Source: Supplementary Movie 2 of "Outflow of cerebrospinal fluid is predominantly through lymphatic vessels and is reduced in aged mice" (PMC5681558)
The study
The authors infuse fluorescent tracers into the cerebrospinal fluid of anaesthetised mice and use near-infrared stereomicroscopy to examine by which routes, and how fast, the tracers leave the skull, and whether age matters.

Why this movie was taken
To monitor collecting lymphatic vessels and mandibular lymph nodes, which lie directly under the skin, without surgery. A Prox1-GFP mouse (a lymphatic reporter line) received 2.5 µL of 200 µM P40D680, a 40 kDa pegylated near-infrared dye, in the right lateral ventricle. The shaved neck is filmed through the skin. The single greyscale panel shows near-infrared signal (Cy5 filter set), brighter where there is more tracer, plus tissue autofluorescence; GFP is not the channel shown. The right side of the movie is the left side of the mouse. A title card comes first. Filming starts 5 min after infusion and lasts about 25 min, acquired at 1 image per second; the yellow clock counts from the start of filming. Scale bar 2000 µm.

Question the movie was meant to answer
Does tracer signal appear in this neck region during the recording, and if so where, when, and how does it change over time?

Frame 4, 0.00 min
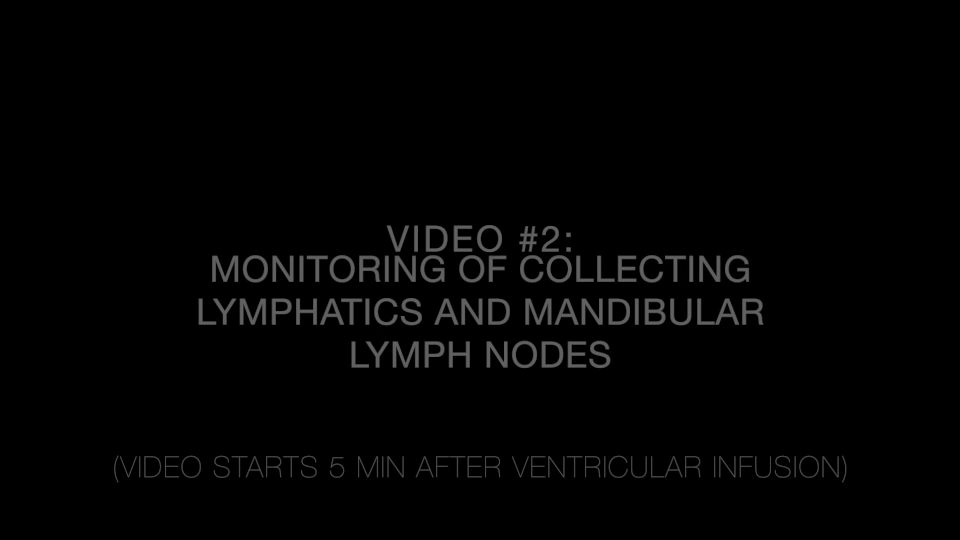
The system is the drainage path that carries cerebrospinal fluid (CSF) out of the skull. The choroid plexus secretes CSF into the ventricles. It flows through them into the subarachnoid space, and how it leaves from there is debated: across arachnoid projections into venous sinuses, or along cranial nerves and through dural vessels into lymphatics. From other work, initial lymphatics take up fluid through loose, flap-like endothelial junctions, then pass it to collecting vessels, whose valves and contracting muscle drive lymph to nodes such as the mandibular nodes under the jaw skin.

P40D680 tests this route. At 40 kDa, the pegylated dye should cross blood capillary walls poorly, so tracer that leaves CSF for tissue should be collected mainly by lymphatics. Lymphatic delivery should light up discrete vessels and then nodes, whereas tracer reaching the blood should brighten the neck more diffusely. Infusion was into the right ventricle, but CSF mixes across the midline, so either side could receive tracer.

This frame is only the title card and shows no tissue, so it says nothing yet about the neck. It does state that filming starts 5 min after infusion; by then tracer has probably begun spreading from the ventricle, but whether any has reached the neck lymphatics remains open.

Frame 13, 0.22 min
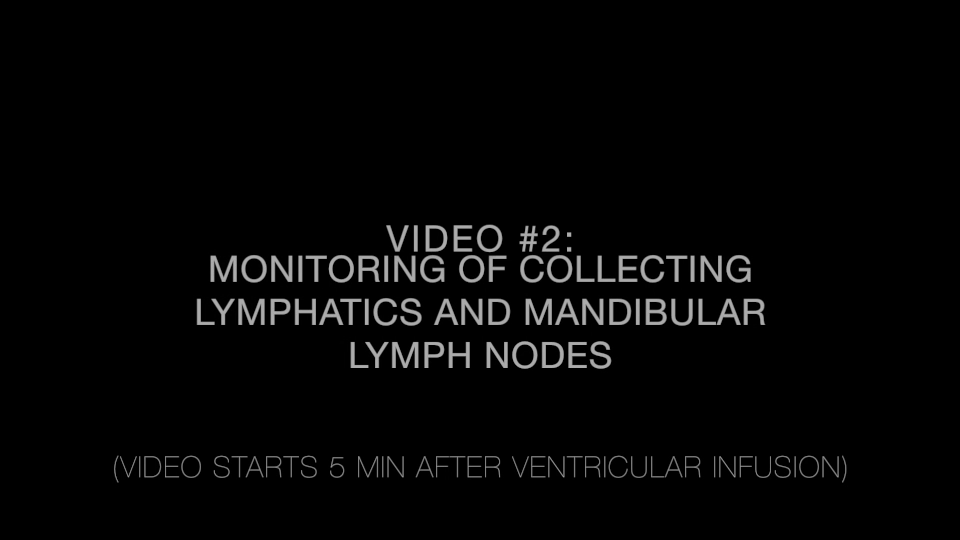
The neck has still not been shown, so nothing can be said yet about whether P40D680 has reached its lymphatics. Only the title card is on view, and its brightening is the lettering fading in, not tracer arriving. The label time here is not time in the animal either, since the filming clock has not appeared.

When tissue does appear, the mouse will already be about 5 min past infusion, so the first view will not be a tracer-free baseline. Any vessel or node that is bright from the outset could hold early-delivered tracer or simply be autofluorescent skin and hair follicles. The stronger evidence for CSF drainage will therefore be signal that rises during filming along a vessel-like path or in a node, compared with the surrounding skin.

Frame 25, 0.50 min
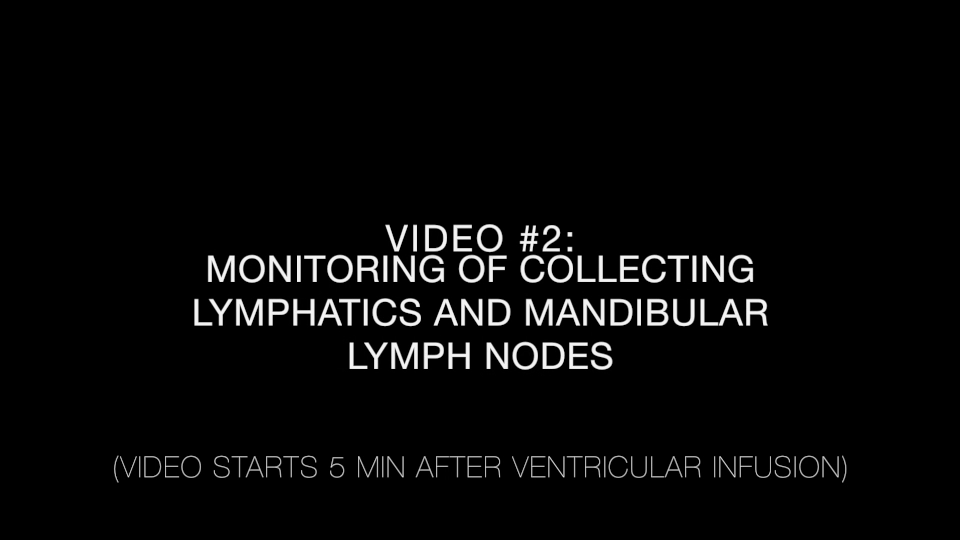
The mouse's neck is still not in view, so this interval adds nothing about whether P40D680 has reached the collecting lymphatics or mandibular nodes. Only the title lettering has brightened, and no biological time has passed on the filming clock.

One point will matter once tissue appears. The delay before any signal shows in a neck vessel will be a sum of steps: tracer spreading from the lateral ventricle through the CSF, leaving the skull, entering initial lymphatics, and being carried by collectors to the jaw region. The neck view sees only the end of that chain, so a late arrival could not by itself say which step was slow, and the exit site from the skull would have to come from other experiments. Anaesthesia can also change CSF flow and lymphatic pumping, so the timing will probably describe this anaesthetised state rather than an awake mouse.

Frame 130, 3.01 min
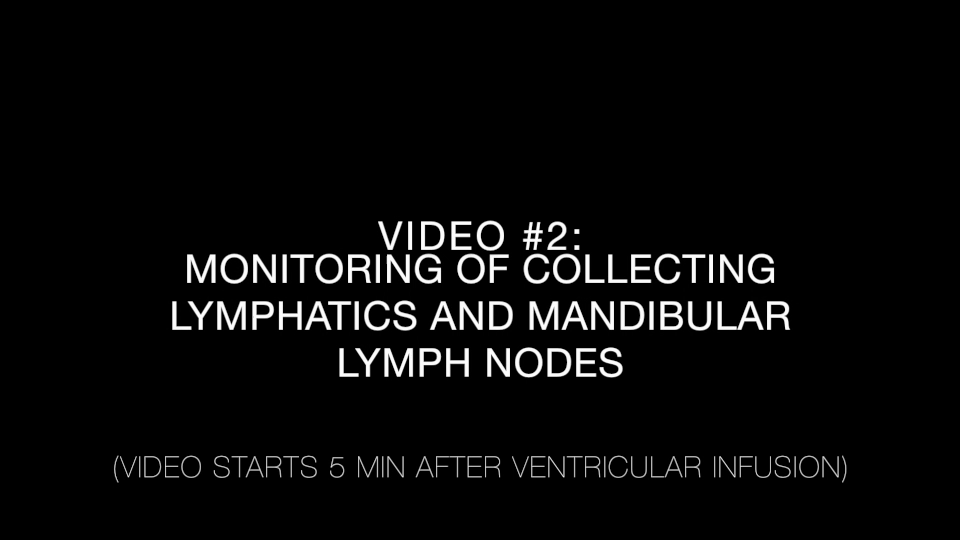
The mouse's neck is still hidden behind the title card, so the collecting lymphatics and mandibular nodes have not been observed and the arrival of P40D680 remains untested. Only the lettering has grown, and the roughly 2.5 min in the labels should not be added to the 5 min since infusion.

When the tissue is shown, vessels and nodes should be read differently. A collector's brightness reflects the tracer in the lymph passing through at that moment, so it can rise, pulse with contractions or fall. A node receives lymph from several vessels and slows it in its sinuses, so its signal would probably build more gradually and last longer. Skin scatters and absorbs some of the near-infrared light, so the first visible signal may lag the true arrival of a small amount of tracer.

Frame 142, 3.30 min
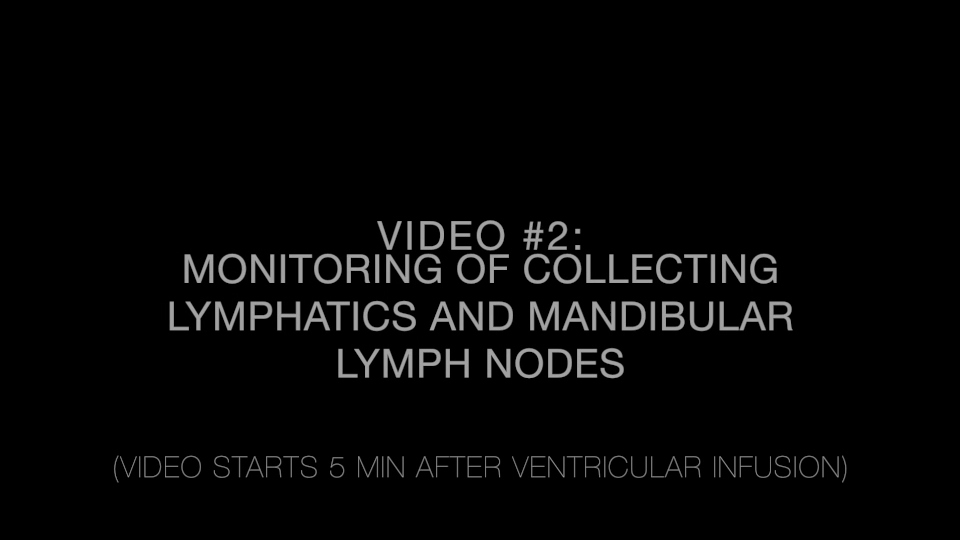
The mouse's neck lymphatics and mandibular nodes remain unseen, so this interval still gives no evidence for or against P40D680 arriving there. The title lettering is fading out, which is a video transition and not tracer clearing.

One limit on identifying vessels is worth setting out before tissue appears. In this Prox1-GFP mouse, GFP would mark lymphatic endothelium, but only the near-infrared signal is shown, so a collector will be visible only once its lymph carries enough tracer. A dark neck would therefore not mean that vessels are absent. A bright line would have to be judged lymphatic from its course, its link to a node and the order in which it fills. Blood vessels run through the same region, and tracer that had reached the circulation could outline them too, probably on both sides and with a more general rise in the skin.

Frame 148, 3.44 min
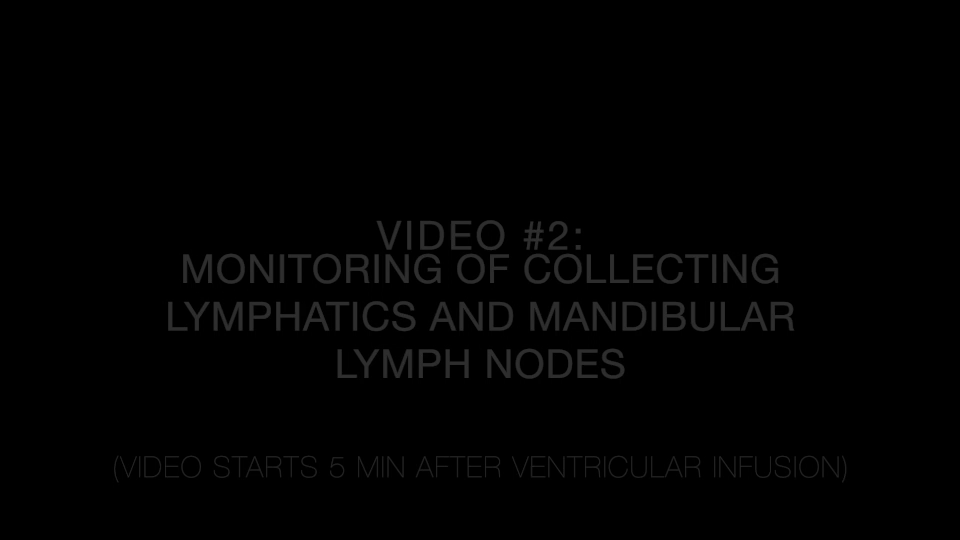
The mouse's neck has still not come into view, so the state of its collecting lymphatics and mandibular nodes is unknown. The title lettering has almost faded out with no tissue behind it, and this black field should not be taken as a neck free of P40D680.

The view will also cover only part of the drainage system. In other rodent work, CSF tracers leaving along the olfactory nerves reach lymphatics of the nasal mucosa, and tracers leaving through other skull openings also enter lymphatics outside the skull. These pathways feed both the superficial mandibular nodes and the deep cervical nodes. The deep nodes lie beneath muscle and would probably be hard to see through skin, so signal at the jaw would demonstrate one outlet without measuring total CSF outflow, and a lack of signal there would not exclude lymphatic drainage elsewhere.

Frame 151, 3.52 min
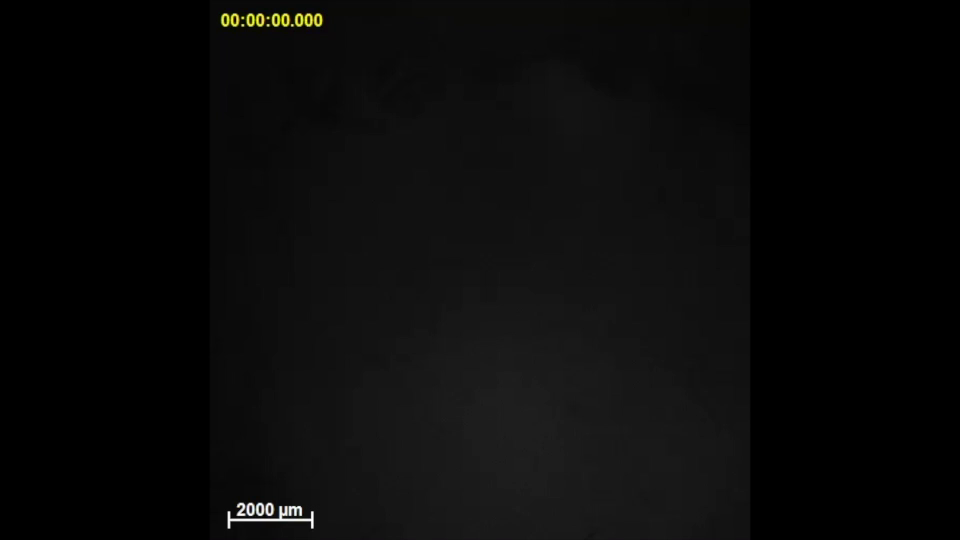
The mouse's neck is now in view at clock zero, about 5 min after infusion, and neither a collecting lymphatic nor a mandibular node stands out on either side. The shaved skin gives only a faint, diffuse glow, somewhat stronger toward one end of the midline, with no vessel-like line or node-sized spot. Such broad, unstructured signal is probably tissue autofluorescence and uneven illumination, although a little tracer already spread through blood cannot be excluded from one frame.

At this moment, P40D680 is probably still mostly within the CSF spaces, or in exit routes and lymphatics upstream of the jaw, with too little in the neck collectors to show through skin. The view may still be fading in from the title card, so this frame is a provisional baseline: overall brightening in the next moments could be the transition, whereas a line or node emerging against the surrounding skin would point to lymphatic delivery.

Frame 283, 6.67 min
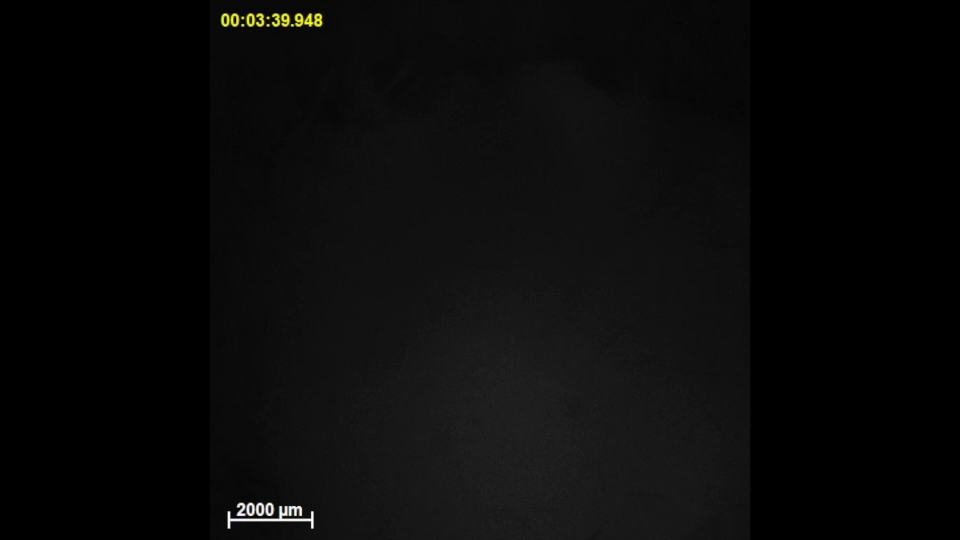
P40D680 has not visibly reached the jaw region by 3 min 40 s on the filming clock, about 8.7 min after infusion: no collecting lymphatic or mandibular node has emerged on either side. The tracer is probably still spreading through the CSF or travelling in exit routes and lymphatics upstream. A small amount below the detection limit through skin also remains possible.

The skin's diffuse glow has kept the same pattern and about the same level throughout, without the general rise expected if much tracer had entered the blood and filled skin vessels. That steadiness favours autofluorescence and uneven illumination as its source, though it cannot exclude a small blood contribution. It also shows that clock zero was not noticeably dimmed by the title transition, so the neck now has a stable baseline of several minutes against which a vessel or node that fills later can be judged.

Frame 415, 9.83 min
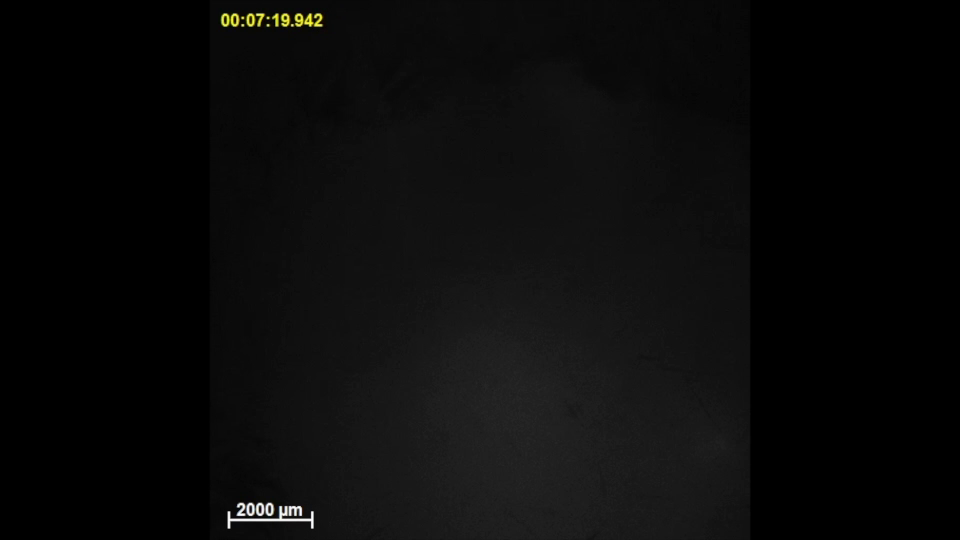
P40D680 signal is now rising in the neck, first along the midline and then at a discrete site on the mouse's left. The broad midline glow starts to strengthen at about 4 min on the clock and is roughly 17% above its starting level by 7 min 20 s, while the snoutward and lateral skin stays flat. A change in lighting would not act so locally. Tracer in the blood is also a poor fit: in ketamine-anaesthetised mice none was detectable in blood 15 min after infusion (PMC6338719). The glow probably comes from deep tracer, perhaps in CSF under the brain, which MRI shows filling within about 15 min of the start of infusion (PMC8855808), or in deep exit routes, blurred by tissue above.

A faint patch separates from the skin near the left edge from about 6 min, roughly 11 min after infusion, and is clearest at 7 min 20 s. It is probably a mandibular node beginning to receive lymph. The right side has no matching patch, but a trace of a line is emerging there toward the snout, barely above the skin, probably a collector carrying its first tracer. The thin, straight dark lines beside the left patch are probably hairs on the skin.

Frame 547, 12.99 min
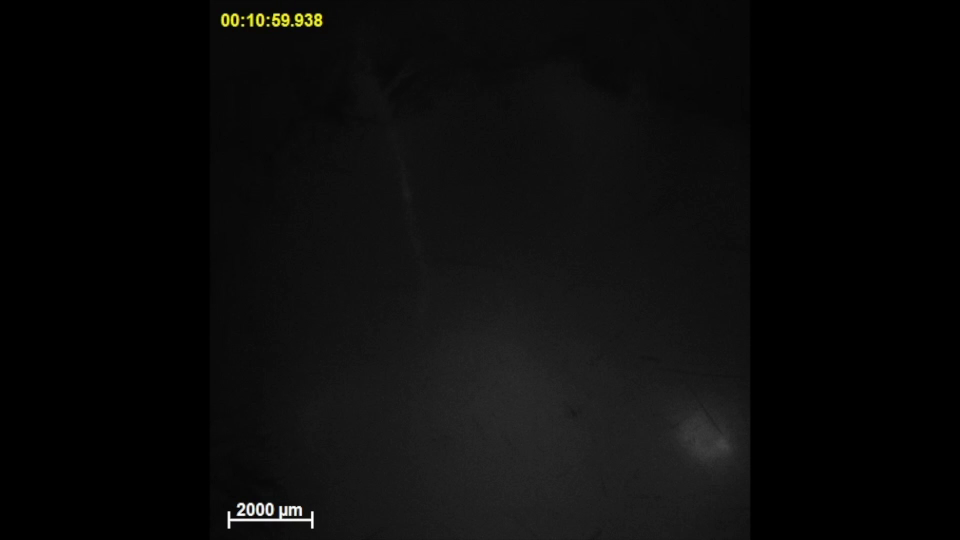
P40D680 is now reaching the superficial lymphatic pathway on both sides of the neck. On the mouse's left, the faint patch has grown into a rounded body just over 1 mm wide, almost certainly a mandibular node filling. Signal began at a small lateral focus, which stays brightest, and then spread medially around a slightly dimmer centre, as if lymph enters laterally and fills the node's outer sinus first. Its feeding vessel is not visible, probably because it is deeper or outside the view.

On the right, a thin line toward the snout becomes easy to see between about 8 and 9 min on the clock. More of its length shows with time, but its stretches brighten nearly together once each is scaled to its own later level, so this is a vessel rising above the skin glow rather than a visible front of lymph travelling along it. Its course still fits a collector. At the site expected for the right node, a very faint, blurred patch begins at about 9 min, some 3 min after the left node.

Skin away from these structures stays nearly constant, favouring lymph over blood, but the midline glow keeps rising, to about a third above its start, probably from deeper tracer. Filling of the left node despite right ventricular infusion suggests tracer crossed the midline upstream.

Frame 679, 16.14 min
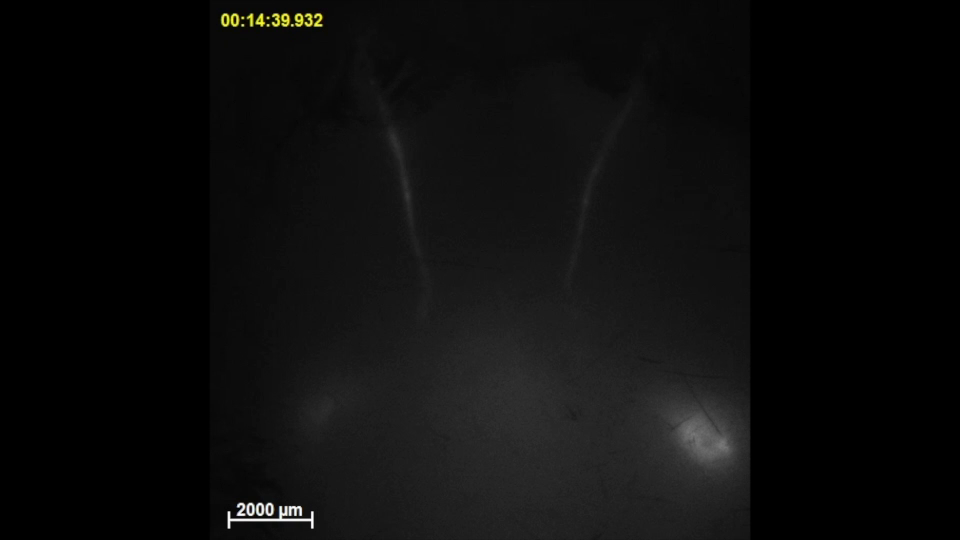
P40D680 is now being carried in collectors on both sides of the neck, about 19.7 min after infusion. The left collector, so faint at first that it only becomes plain at about 11.6 to 12.2 min on the clock, has filled into a near mirror image of the right one, which has more than doubled its contrast over the skin. This paired anatomy strengthens the case for lymphatic delivery. Both vessels rise throughout, with brief fluctuations of roughly a tenth or more on the right that fit uneven lymph transport, but these samples are too sparse to show contractions.

The left collector fades from view before reaching a node. The right one seems to continue as a faint, blurred band bending laterally to the right patch, which strengthens steadily; this is probably the right mandibular node, fed by this collector as it dives deeper.

The left node keeps brightening, as expected if tracer enters faster than it leaves, and a separate glow is growing on its medial, snoutward side: another lobe or node, a deeper afferent vessel or scattered light. The node was bright before the left collector appeared, so another, unseen afferent probably supplied it first. The midline glow has reached about one and a half times its starting level, probably deep tracer plus light scattered from the nodes.

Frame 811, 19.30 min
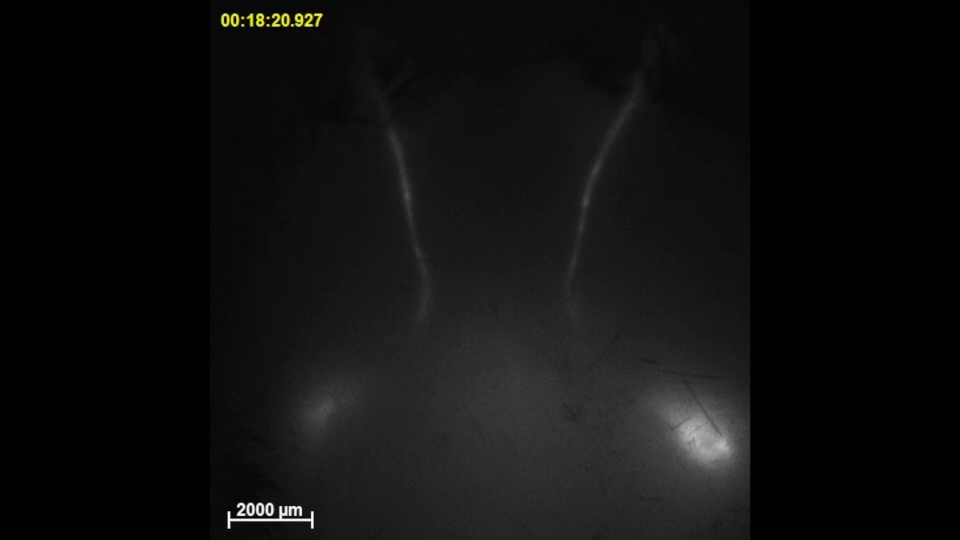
Both mandibular nodes are accumulating P40D680 at an increasing rate, about 23.3 min after infusion. The right patch has brightened steadily and gained a distinct core, which supports it being the right node, later and still much dimmer than the left. Greater depth could also make it look dimmer.

The left node gains more per minute late in this interval than before, so inflow clearly exceeds outflow. Its medial, snoutward neighbour is also stronger and now looks like a separate spot rather than a smooth halo, so it may be a second node or lobe, although a deep afferent vessel cannot be excluded.

The left collector climbs steeply, almost tripling its contrast and catching the right one at about 18 min on the clock. The right collector also gains, mostly before about 16.5 min, then rises little until 18 min while fluctuating from sample to sample. The two sides therefore receive tracer on different schedules. Brighter beads stay at fixed places along both vessels, which fits lymph held at valves or wider segments, but contractions are not resolved. The right vessel's faint continuation toward its node persists; the left one still cannot be traced to a node.

Skin across the neck now brightens too, most strongly between the nodes. Light scattered from filling nodes and deep tracer probably explain most of this.

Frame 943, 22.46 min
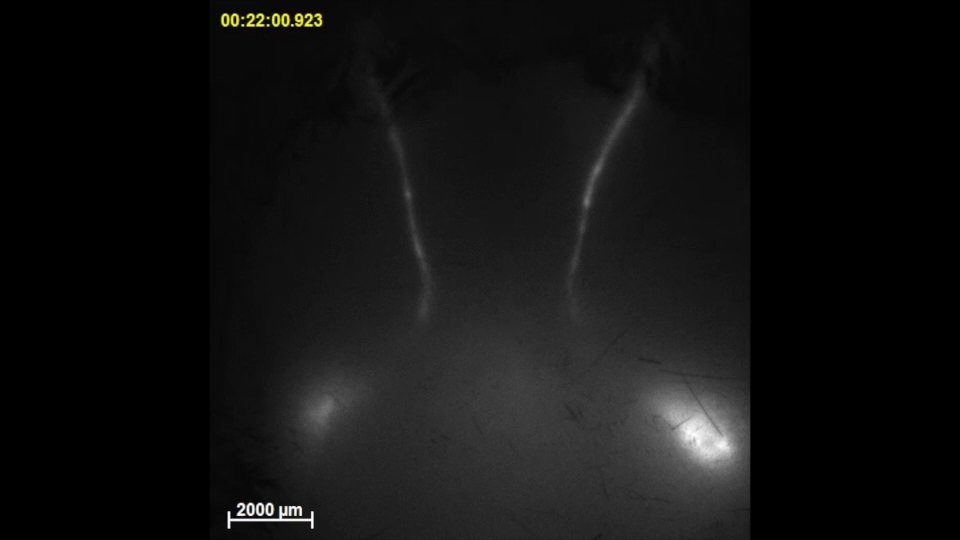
Both mandibular nodes are still taking up P40D680 faster than they lose it, about 27 min after infusion. The left node brightens over most of its body and its snoutward neighbour strengthens. Its core is now close to display white, so further gains there may be under-read. The right node gains about half as much per minute in absolute terms, but both have risen by about half of their earlier level.

The collectors are also still gaining. Contrast over the skin rises by more than half in each, and the left one now exceeds the right, so the lymph arriving is becoming richer in tracer, or the vessels are fuller. On top of this rise, each brightens and dims between samples while its beads stay in place. These swings are not shared between the two sides, which argues against lighting or a common body movement and fits uneven, probably pumped lymph. Exposed mouse flank collectors contract about 6.5 times a minute (PMC4785392), too fast for samples spaced this widely to follow reliably.

The midline glow is now about twice its starting level, and the snoutward and lateral skin has brightened by about a quarter to a third. Light scattered from the nodes and deep tracer probably explain most of this. Some tracer returning to blood with lymph could add to it by now, but cannot be separated here.

